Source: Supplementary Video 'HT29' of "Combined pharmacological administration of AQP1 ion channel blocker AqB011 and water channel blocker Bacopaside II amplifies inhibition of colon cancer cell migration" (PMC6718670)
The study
The authors apply AqB011, a blocker of the AQP1 ion channel, and bacopaside II, a blocker of the AQP1 water pore, singly or together to human colorectal adenocarcinoma cell lines, and measure migration and invasion.

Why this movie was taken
It compares treatments during circular wound closure in HT29 cells, a line chosen for its previously reported high AQP1 expression. A confluent monolayer in low serum (2% FBS) with the mitotic inhibitor FUDR was wounded with a pipette tip, then imaged live at 37 °C. Images are greyscale transmitted light, with no fluorescent marker. Four panels side by side, left to right: Vehicle (DMSO plus methanol), AqB011 (20 µM), Bac II (bacopaside II, 15 µM) and Dual (both agents; 20 µM and 15 µM). Each shows part of a wound edge, with the monolayer at the top and the cleared area below at the start. According to the methods, frames are 30 min apart for 24 h; no clock is printed. Scale bar 100 µm.

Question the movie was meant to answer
How do the wound edge and the individual cells near it behave over time in each treatment, and do the four conditions differ?

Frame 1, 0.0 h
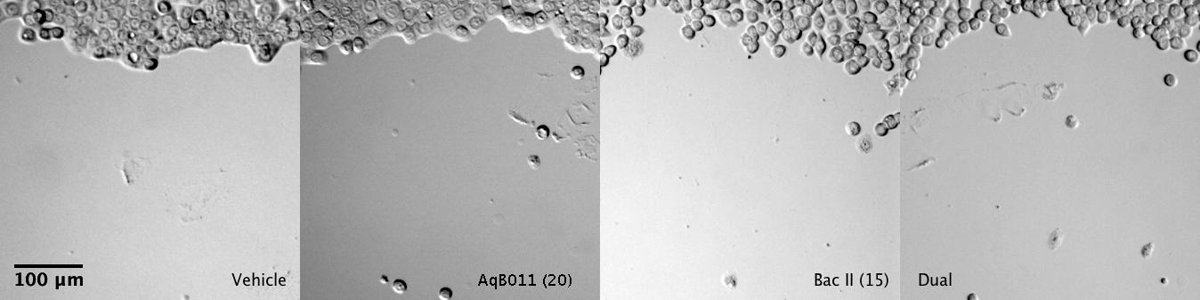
HT29 cells are colorectal adenocarcinoma epithelium that grow as cohesive islands held by cadherin junctions. When a sheet like this gains a free edge, its border cells normally push actin-driven lamellipodia onto bare substrate, grip it through integrins and pull their neighbours along. AQP1 is thought to help in two ways: its water pore may let water enter and swell the advancing protrusion, while its cGMP-gated central ion channel would supply the accompanying cation flux. Bacopaside II and AqB011 test these routes separately and together. Because FUDR blocks division, advance should mostly reflect spreading and migration.

All four wounds are open, with only scattered cells and remnants left by the scrape. The sheets do not start alike, however. In vehicle and AqB011, flattened cells press together behind a smooth, continuous margin, and in vehicle one blunt group already juts forward. In Bac II, and largely in Dual, cells are rounded and individually outlined, with gaps between them and a ragged border, suggesting weaker spreading and cell–cell contact. Bacopaside II probably acted before imaging began, but uneven wounding or seeding could also explain this, and one frame cannot separate them. Each edge must therefore be judged against its own start.

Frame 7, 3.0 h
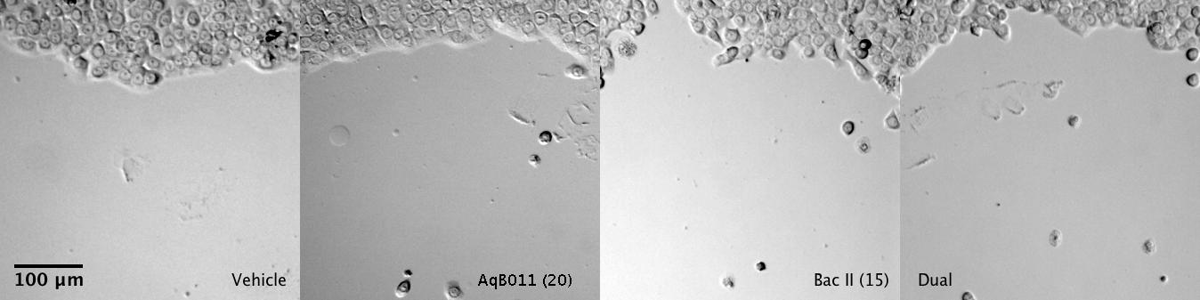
The cells are re-spreading and tightening their junctions before much wound closure happens. In vehicle, the border puts out a thin bright lamella and the blunt group leads, moving roughly one cell diameter into the gap. With AqB011, rounded cells at the margin flatten and join their neighbours within about an hour, then extend thin skirts of their own. This fills the indentations and straightens the edge, so blocking the ion channel has not stopped protrusion.

The Bac II and Dual cells also flatten and pack together, more gradually, which qualifies my first note: their rounding was largely reversible, so it may reflect recent disturbance as much as drug. Their gain is mostly cohesion, with little net advance. In Bac II some border cells become angular, but the cleft near one side widens, probably because tightening contacts draw the islands apart. The Dual edge stays scalloped. Three hours is too short to rank the treatments. Most isolated cells stay rounded and go nowhere, consistent with HT29 moving mainly as a sheet.

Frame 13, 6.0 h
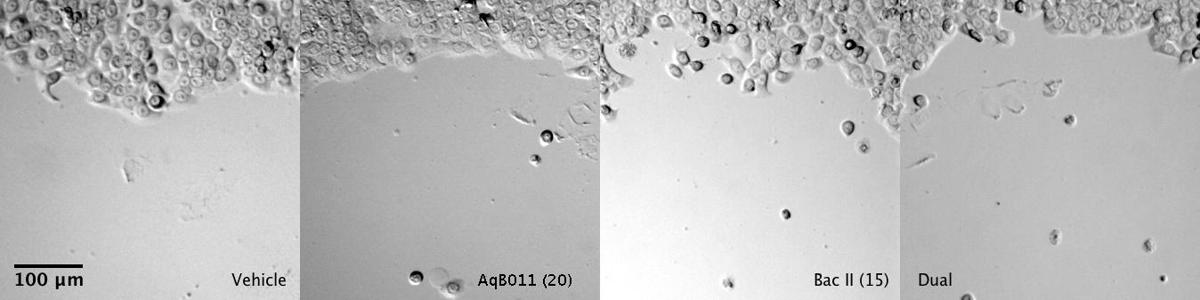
Cohesion and speed both separate the conditions now. In Bac II, the border reverses the packing I described at 3 h: cells pull out of the margin as a short chain, then part by about 5 h, trailing thin tethers that are probably retraction fibres or stretched last contacts. They lack direction: the front cell turns back and rejoins two others by 6 h. Yet protrusion survives, since the island across the cleft fans out a broad lamella and the loosened patch spreads back over much of the cleft, gaining roughly 30 µm or more. Bacopaside II may weaken adhesion, but this patch was loose from the start.

Vehicle cells loosen too, becoming rounder and more separately outlined while the whole margin advances about 35 µm, the blunt group most, and one border cell stretches out. Loosening is therefore not unique to the drug, and my "moving mainly as a sheet" was too general. The AqB011 sheet stays smooth and tight, creeping forward about half as far behind a flat skirt. The Dual margin stays scalloped and gains under 10 µm; a rounded cell appears at its flank.

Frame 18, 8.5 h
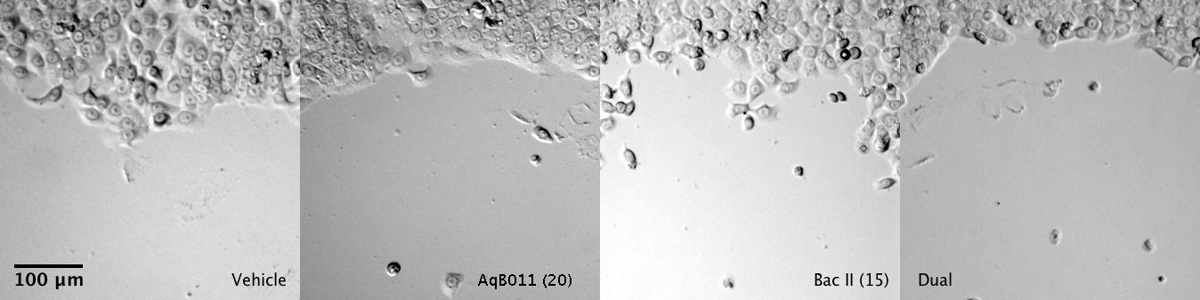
Two styles of movement are diverging: cells lead as groups in vehicle but escape singly in Bac II. The vehicle group narrows into a wedge and gains roughly 40–50 µm, with a tip cell extending ahead while neighbours stay in contact, as expected when leader cells pull on followers.

In Bac II, a cell leaves the island beside the cleft and covers about 50 µm in an hour, then slows, drifts sideways and doubles back. Motility therefore persists under water-pore block; poor persistence and contact may limit it more than speed. The island's broad lamella, which I took as surviving protrusion, retracts as its cells separate. Meanwhile one cell of the trio crosses to the island side and the others rejoin the margin, so contacts are breaking and re-forming.

AqB011 remains cohesive and slow, although one border cell now projects out and a nearby isolated cell flattens and elongates. The Dual margin fills its notch and advances slightly, remaining a compact sheet. Bac II's scattering is thus not reproduced when AqB011 is added, though starting differences could explain that.

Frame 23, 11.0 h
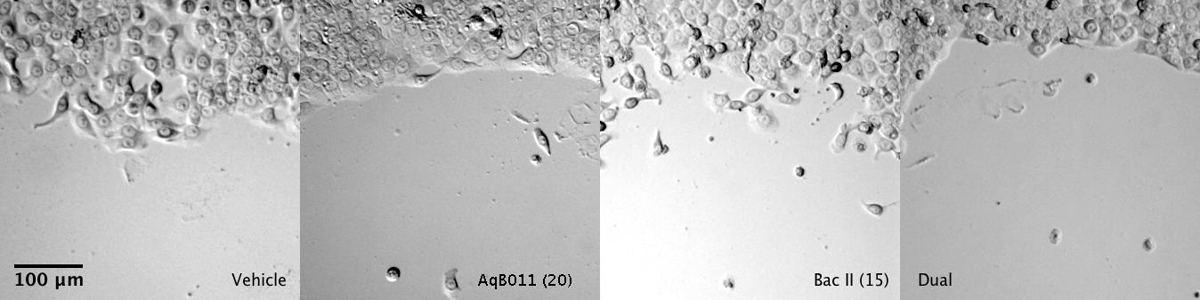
Bac II escapees keep moving but gain little ground, probably because their polarity does not last. The escaped cell near the right flank goes out, partly back and out again within 2.5 h, while the one on the left wanders sideways. In the cleft, two rounded bodies give way to one elongated cell, which extends a long process that thins by 10 h, then beads and fragments while the body stays put. That suggests a retraction fibre or failed protrusion breaking up, though cell damage is possible. A cell in the small cluster spreads a broad lamella, so protrusion persists, and the margin behind still creeps forward by about 20 µm.

In vehicle, the wedge broadens more than it lengthens. Its hooked tip cell unrolls, flattens against its followers and spreads a wide lamella sideways, so the leader stays joined to the group. One flank cell stretches outward with a long tail.

The AqB011 sheet reabsorbs its projecting cell: a gap opens behind it, then closes as the cell flattens along the margin. Both the AqB011 and Dual margins creep forward by only about 10 µm.

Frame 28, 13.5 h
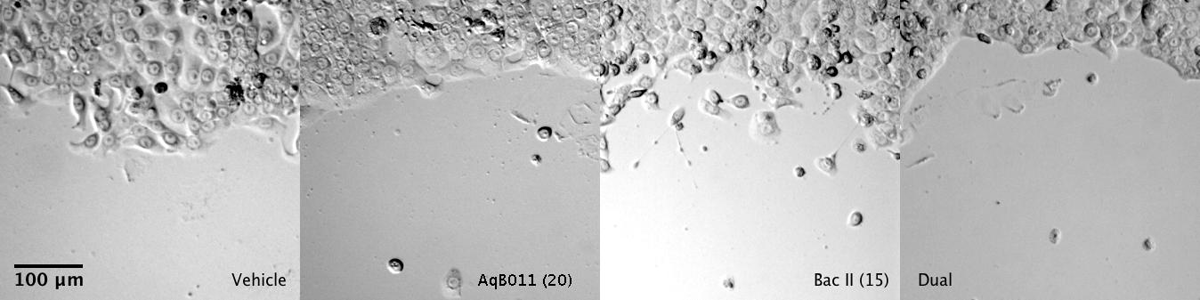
Vehicle cells are consolidating the ground they have won: flat cells spread into the openings inside the wedge and largely reseal them, while border cells stretch along the margin behind thin lamellae. The tip gains only about 10 µm, and the flank begins to fill in. Two cells within the wedge round up by 11.5 h and stay compact. With division blocked, they are probably detaching or dying, but mitotic arrest is possible. The dark granular cluster appearing by 13 h could be a disintegrating cell or settled debris.

In Bac II, the left-hand escaped cell turns back toward the sheet from about 12.5 h, trailing long, thin processes toward its former positions. These support retraction fibres. Another cell leaves the right-hand cluster, narrows, then fans out a broad front roughly 30 µm farther on. The earlier escapee rounds and lingers, so polarity remains intermittent.

AqB011's elongated isolated cell rounds by 12 h, losing its spread shape; its sheet and the Dual sheet stay compact with little advance.

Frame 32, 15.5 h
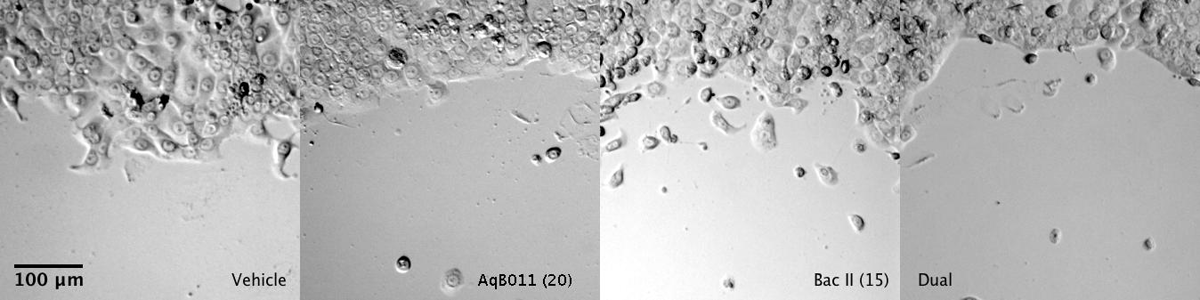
Cell loss now accompanies vehicle's collective advance, and the lead begins to pass to a new group. On the left flank, a hooked cell with three or so others joined behind it pushes out about 25 µm and overtakes the old wedge, which gains roughly 10 µm; a cell on the right flank also stretches outward. The two rounded cells in the wedge break into dark granular clumps by about 14.5 h, which favours death over the mitotic arrest I left open and suggests the earlier cluster was also a disintegrating cell. Flat neighbours keep the sheet continuous around the remains.

Bac II still sheds single cells. One at the left margin extends a process, spreads, then pulls free after 14.5 h and travels several tens of micrometres. The earlier left-hand escapee reverses outward again, now leaving a thin, beading strand toward the sheet. The strand switching sides with direction strongly supports retraction fibres.

The Dual margin, until now quiet, pushes out one spread cell from about 14.5 h while another rounds at the border; both stay near the sheet. AqB011 gains under 10 µm, though a small dark body, perhaps a shed cell, appears beside its left edge.

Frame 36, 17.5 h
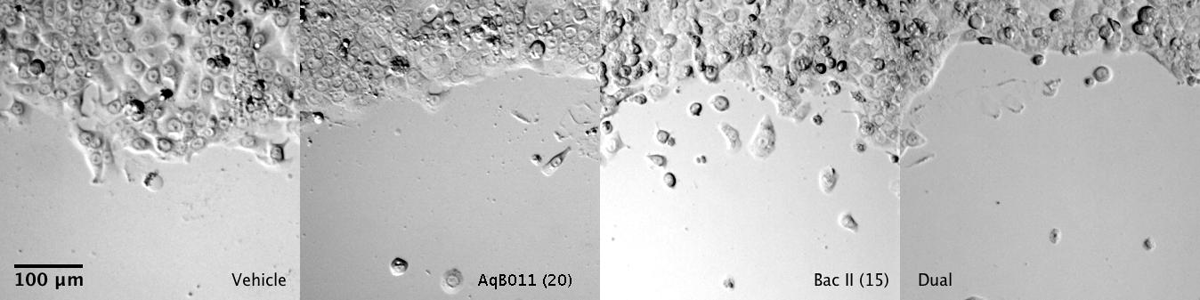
Bac II cells still spend their movement on sideways travel and reversals. One escapee that came off the left border by about 15 h covers roughly 80 µm in 2 h, nearly parallel to the sheet. The cell freed after 14.5 h steps away from the escapee it had met, briefly keeping a thin tether, then turns back, and the two far right-hand escapees mostly change shape in place. Small rounded bodies, perhaps cell fragments, also move: two come together, and a dark one travels toward the margin. One of them ends the beading strand until about 16.5 h and shifts with it, so my retraction-fibre reading was too confident; the strand may be a stretched bridge to a fragment.

Dual's projecting cell separates by 16.5 h, travels about 25 µm and rounds. Scattering is therefore not wholly absent there, though still rare.

In vehicle, the left-flank group lengthens into a finger about 15 µm farther on, while the wedge hardly moves and the stretched right-flank cell shortens into the margin. A dark granular clump slides out between finger and wedge and by 17.5 h lies ahead of them, attached to a pale sphere; this is probably a dead cell with a large bleb. AqB011's isolated cell elongates again, so its rounding was reversible; its sheet creeps about 5 µm.

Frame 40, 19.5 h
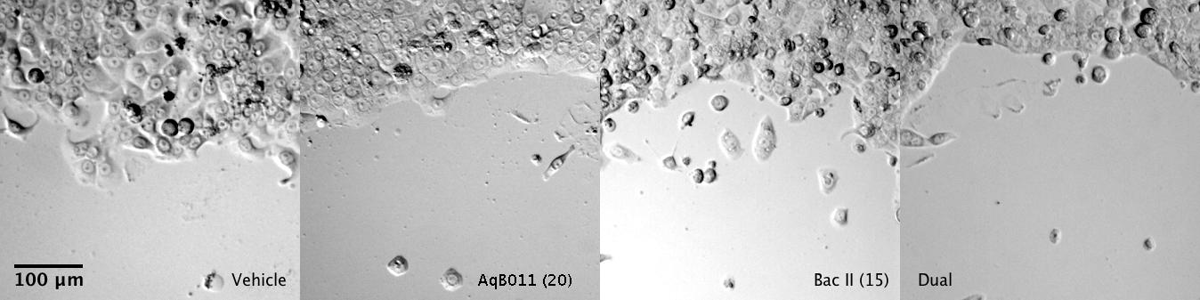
The vehicle sheet stays under tension while its front slows. A hole tears open at the base of the left-flank finger by 18 h and is filled by 19.5 h as flat cells spread back across it, so cohesion depends on continual repair. The finger itself widens into a patch of about four very flat cells that stays ahead of the old wedge. A border cell on the right flank stretches into a hook. One rounding cell at 18 h is followed within half an hour by two similar dark spheres side by side, either a division that escaped FUDR or paired dying cells. The clump with its pale sphere travels roughly 170 µm from the wedge without spreading or elongating, as expected of detached debris drifting.

In Bac II, two escapees meet, travel together, gather small bodies and round up, while a neighbour trails a lengthening strand toward a dark cell. Motility again yields encounters rather than closure.

In Dual, two spread cells in file extend about 40 µm in from the left side, and rounded cells collect at the border. "Still rare" may thus understate its loosening. AqB011's sheet absorbs a rounded cell and creeps only a few micrometres.

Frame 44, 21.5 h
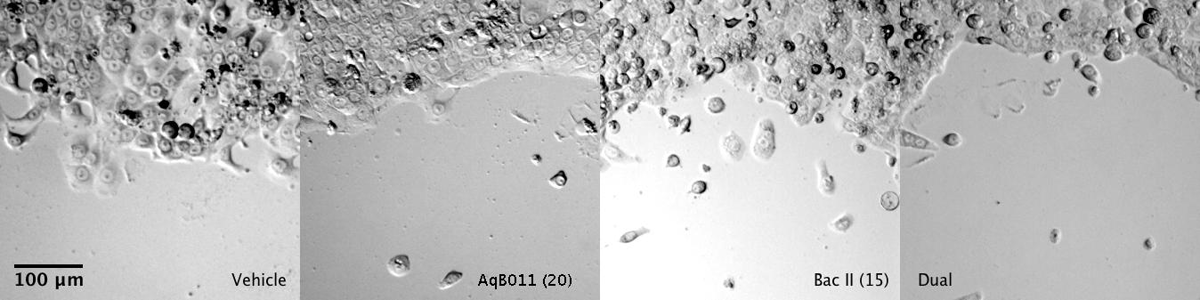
Bac II escapees break up as quickly as they gather. The rounded pair parts by 20 h: one cell travels roughly 80 µm back toward the sheet, briefly trailing a tail, while its partner rounds and then moves about 30 µm outward in the last half hour. The neighbouring cell loses its long strands, so these contacts probably carry little lasting adhesion. An elongated cell also enters from the side, but the margin gains almost nothing.

In Dual, the front cell of the file rounds by 20.5 h, stays tethered, then separates by 21.5 h, and another loosens beneath the border. Escape recurs without sheet advance.

Vehicle's wedge stands still and its flat left-hand patch stays in front, spreading a few micrometres, while gaps open behind stretched flank cells, suggesting tension outpaces repair there. Its two dark spheres have not spread in two hours, so they are dying cells or daughters that failed to re-attach. The drifting clump has left the field.

AqB011's sheet creeps forward only a few micrometres, yet one isolated cell rounds as another elongates.

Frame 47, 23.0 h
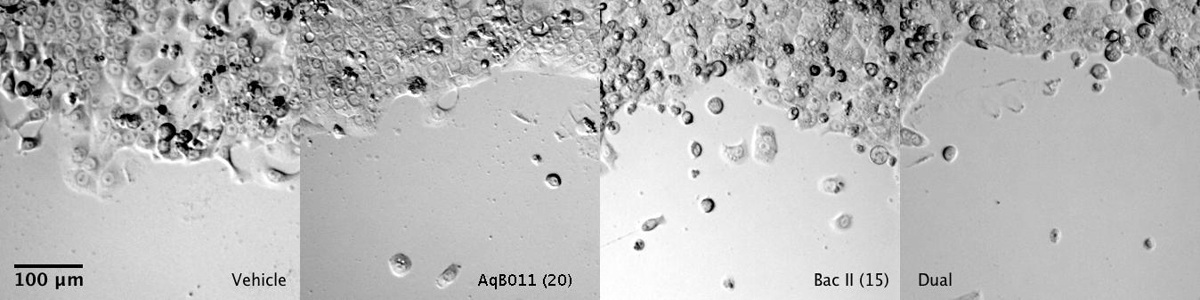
Late in the experiment, single cells still move while the sheets only creep. In Bac II, an elongated cell turns sheetward and covers about 35 µm behind a broad front, trailing a long thread probably left as a retraction fibre. A small granular body follows it, perhaps towed or drifting. The escapee that went back stays against the margin and its outward partner, still rounded, moves about 30 µm farther, then stops by 22.5 h. The neighbour that lost its strands slides about 30 µm sideways as a spindle. A spread cell hollows on its sheet-facing side, leaving two adhesive horns. A round, granule-filled cell travels roughly 70 µm to the margin without spreading, so drift or sliding is as plausible as crawling.

Dual's freed cell briefly elongates, then rounds after about 20 µm, while the cell behind it shortens.

In vehicle, the paired dark spheres become a cluster of several round bodies by 22.5 h, fitting fragmentation or accumulating dead cells. The flat left-hand patch still gains about 10 µm and a right-flank cell flattens, but the gap beside it persists. AqB011's margin creeps, one border cell bows into a thin-rimmed crescent and the angular isolated cell rounds.

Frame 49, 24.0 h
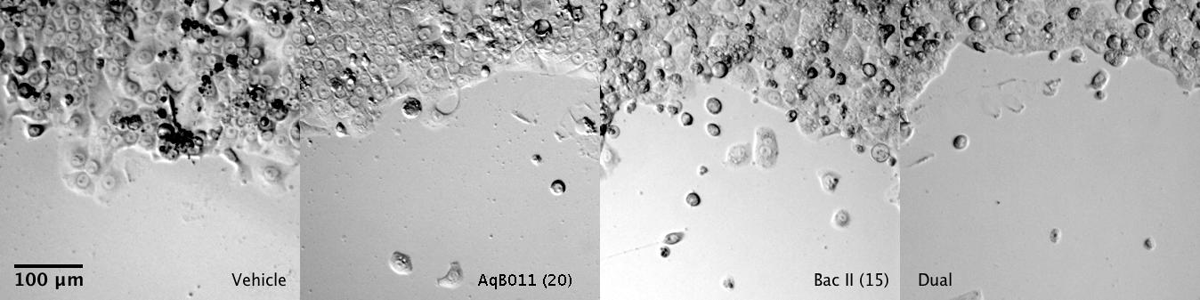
The experiment ends with little edge movement while remains and single cells still shift. In vehicle, the cluster of round bodies collapses into a dark, branching mass by 23.5 h and extends a strand about 50 µm inward by 24 h, probably clumped dead-cell debris; flat cells around it keep the margin intact. In AqB011, the dark granular cluster rounds and moves about 30 µm outward, perhaps as a shed dead clump, while an isolated cell fans out a broad front.

Bac II's elongated cell turns outward again, lengthening its thread, and the granular body keeps pace, favouring towing. The spindle-shaped cell moves about 40 µm closer to the sheet and rounds, and the horned cell refills its hollow. Dual's freed cell drifts roughly 20 µm and stays round.

Across 24 h, the vehicle margin advanced most, by about 160 µm averaged along the edge and most at its left-hand patch. Bac II gained roughly 100 µm while scattering, AqB011 about 85 µm as a compact sheet, and Dual least, about 50 µm. Unequal starting edges and one field per treatment prevent firm attribution to AQP1 block.

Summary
HT29 cells close a wound mainly as an epithelial sheet: border cells extend lamellae, grip the substrate and draw junction-linked neighbours forward, and with FUDR limiting division the sheet must gain area largely by spreading and migration. At 0 h the vehicle and AqB011 sheets were smooth-edged, while Bac II and most Dual cells were rounded and loosely packed; these largely flattened and packed together by 3 h. By 8.5 h vehicle cells were advancing as a wedge behind an attached leader cell, Bac II cells were escaping singly, and the AqB011 and Dual sheets stayed compact. From 13.5 to 17.5 h a second vehicle group on the left flank overtook the wedge and flattened into a leading patch, while gaps behind it tore and resealed. Bac II escapees wandered, reversed, met and parted, so they closed little wound, although the margin behind them kept advancing. Dual cells began pulling out at about 14.5 h, in small numbers. After about 19.5 h the edges moved only a few micrometres per hour or less. Dark rounded cells and clumps, the clumps probably dead cells, increased in every panel from about 3 h, most heavily in vehicle late on. No wound closed in view.

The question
Partly. Averaged along the visible edge, the vehicle margin advanced about 90 µm by 8.5 h and about 160 µm by 24 h; Bac II about 65 and 105 µm; AqB011 about 45 and 85 µm; Dual about 20 and 50 µm. Bac II's figure includes refilling a cleft that was open at the start. Vehicle was thus fastest and Dual slowest, at roughly half the single treatments, with most of Dual's gain after 8.5 h. AqB011 kept creeping to the end. Individual behaviour differed as much: Bac II shed many motile but poorly directed cells (8.5–24 h), Dual few, AqB011 almost none. Published work also reports slower HT-29 migration at 15 µM bacopaside II (PMC8148107), a dose below the 20 µM needed to slow HT-29 growth (PMC6070819). Here, unequal starting edges, one field each and no AQP1 readout prevent attributing the differences to channel block.

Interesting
First, Bac II cells scattered yet stayed motile, so cohesion or directional persistence may fail before locomotion does. I am confident of the scattering, but not that the drug caused it, because this patch began loose; in the paper's SW480 video, vehicle cells also start ragged and leave singly. Tracking cells across replicate wounds matched for density, with E-cadherin staining and AQP1 knockdown, would test this.

Second, Dual both advanced least and shed fewer cells than Bac II alone, which could mean that ion-channel block adds to slowing and suppresses escape. Confidence is low, given the different starting packing. Adding AqB011 to sheets already scattering under bacopaside II, and counting detachments, would test it.

Third, dark clumps were largest in vehicle, the furthest-advancing sheet, but dark material also rose several-fold in AqB011, so it does not simply follow advance. FUDR, low serum or stretch may kill cells that the sheet then extrudes; FUDR blocks thymidylate synthase and can kill cells through DNA damage at replication (PMC5312313). I am fairly sure that some cells died, unsure why. Live caspase and membrane-permeability dyes, with and without FUDR and wounding, would separate these causes.

